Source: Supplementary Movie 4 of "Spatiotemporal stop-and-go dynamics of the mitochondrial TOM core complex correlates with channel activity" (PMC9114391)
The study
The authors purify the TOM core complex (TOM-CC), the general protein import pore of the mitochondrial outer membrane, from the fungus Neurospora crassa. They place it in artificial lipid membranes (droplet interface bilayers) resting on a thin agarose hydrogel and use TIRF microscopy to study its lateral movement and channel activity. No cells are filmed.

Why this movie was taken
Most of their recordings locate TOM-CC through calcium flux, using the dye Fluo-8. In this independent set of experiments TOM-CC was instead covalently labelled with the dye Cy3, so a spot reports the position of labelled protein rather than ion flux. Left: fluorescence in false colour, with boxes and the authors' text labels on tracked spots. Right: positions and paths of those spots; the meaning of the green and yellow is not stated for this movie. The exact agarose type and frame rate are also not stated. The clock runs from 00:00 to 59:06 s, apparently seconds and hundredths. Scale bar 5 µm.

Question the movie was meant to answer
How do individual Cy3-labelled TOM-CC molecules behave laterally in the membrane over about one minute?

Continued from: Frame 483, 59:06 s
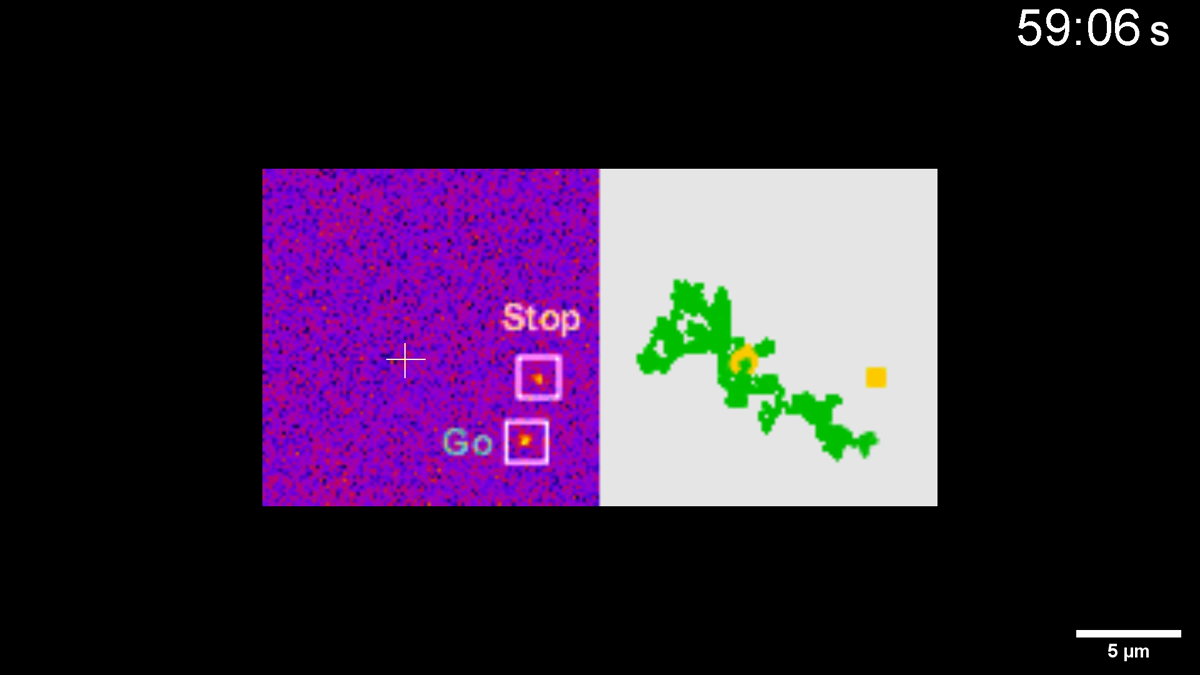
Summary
TOM-CC, the import pore of the mitochondrial outer membrane, here diffuses by thermal motion in a lipid bilayer over agarose. Cy3 reports where the protein is, not whether its pores are open. Two labelled particles start about 6.5 µm apart, both held still. At about 3.5 s one comes loose and wanders for about 30 s, with reversals and loops typical of a random walk, at roughly 0.3 µm²/s. At 33.95 s it stops again at its original site, stays within about 0.1 µm for some 5.8 s, and leaves by 39.9 s. It then diffuses at the same rate onto fresh membrane, reaching about 7.4 µm away and still mobile at 59 s. Its neighbour never leaves its place. Short-range contact with a fixed feature, probably in the agarose and perhaps through Tom22, would explain both the holds and their reversibility. Both Cy3 signals fall lastingly, partly in steps, so photobleaching is likely.

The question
The movie answers the question partly. It shows clearly that one labelled particle alternates between trapped and mobile: held at 00:00, mobile at 24:04, held again at 33:57 and confirmed still at 35:42, then mobile at 43:57, 52:53 and 59:06. The other stays trapped in every frame. This contrast within one bilayer argues against drift of the whole field and against a generally stiff membrane. In the authors' Movie S5, which follows Tom40 alone, none of the tracked molecules stops for even a second, which fits a need for other subunits such as Tom22 in the trapping. Two particles cannot show how common each behaviour is or give reliable hold times. The movie also does not prove that each spot is a single complex, what does the trapping, or whether pore activity changes with it; arrest and pore closure were linked by calcium-flux recordings (PMC12648644).

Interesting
1. The mobile particle stopped twice at the same place, with mean positions about 0.02 µm apart, yet it also passed within 0.1 to 0.2 µm of that place without stopping. This suggests a fixed, short-range trap in the support that does not catch on every pass, or an immobile unlabelled complex. I am confident of the coincidence, but not of the cause. Mapping stop sites for many particles, with and without Tom22's water-exposed domains, or on a non-binding support, would test this.

2. One particle was held for seconds and the other for at least 59 s. They may differ in number of contacts, orientation in the bilayer or protein integrity. Confidence is low with two particles. Hold-time distributions from many would show whether there are separate weak and tight classes; labelling one protein face could reveal orientation.

3. Both spots lose about a third of their signal within about a second of the recapture near 34 s and do not regain it on release. Because the neighbour never moved, the loss does not report trapping. Bleaching at nearly the same moment or a fall in excitation could cause it. The mobile particle began brighter and may carry more dye or more than one complex. The dimming is certain, its cause less so. Counting bleaching steps, varying laser power and two-colour labelling would separate dye loss from dissociation.

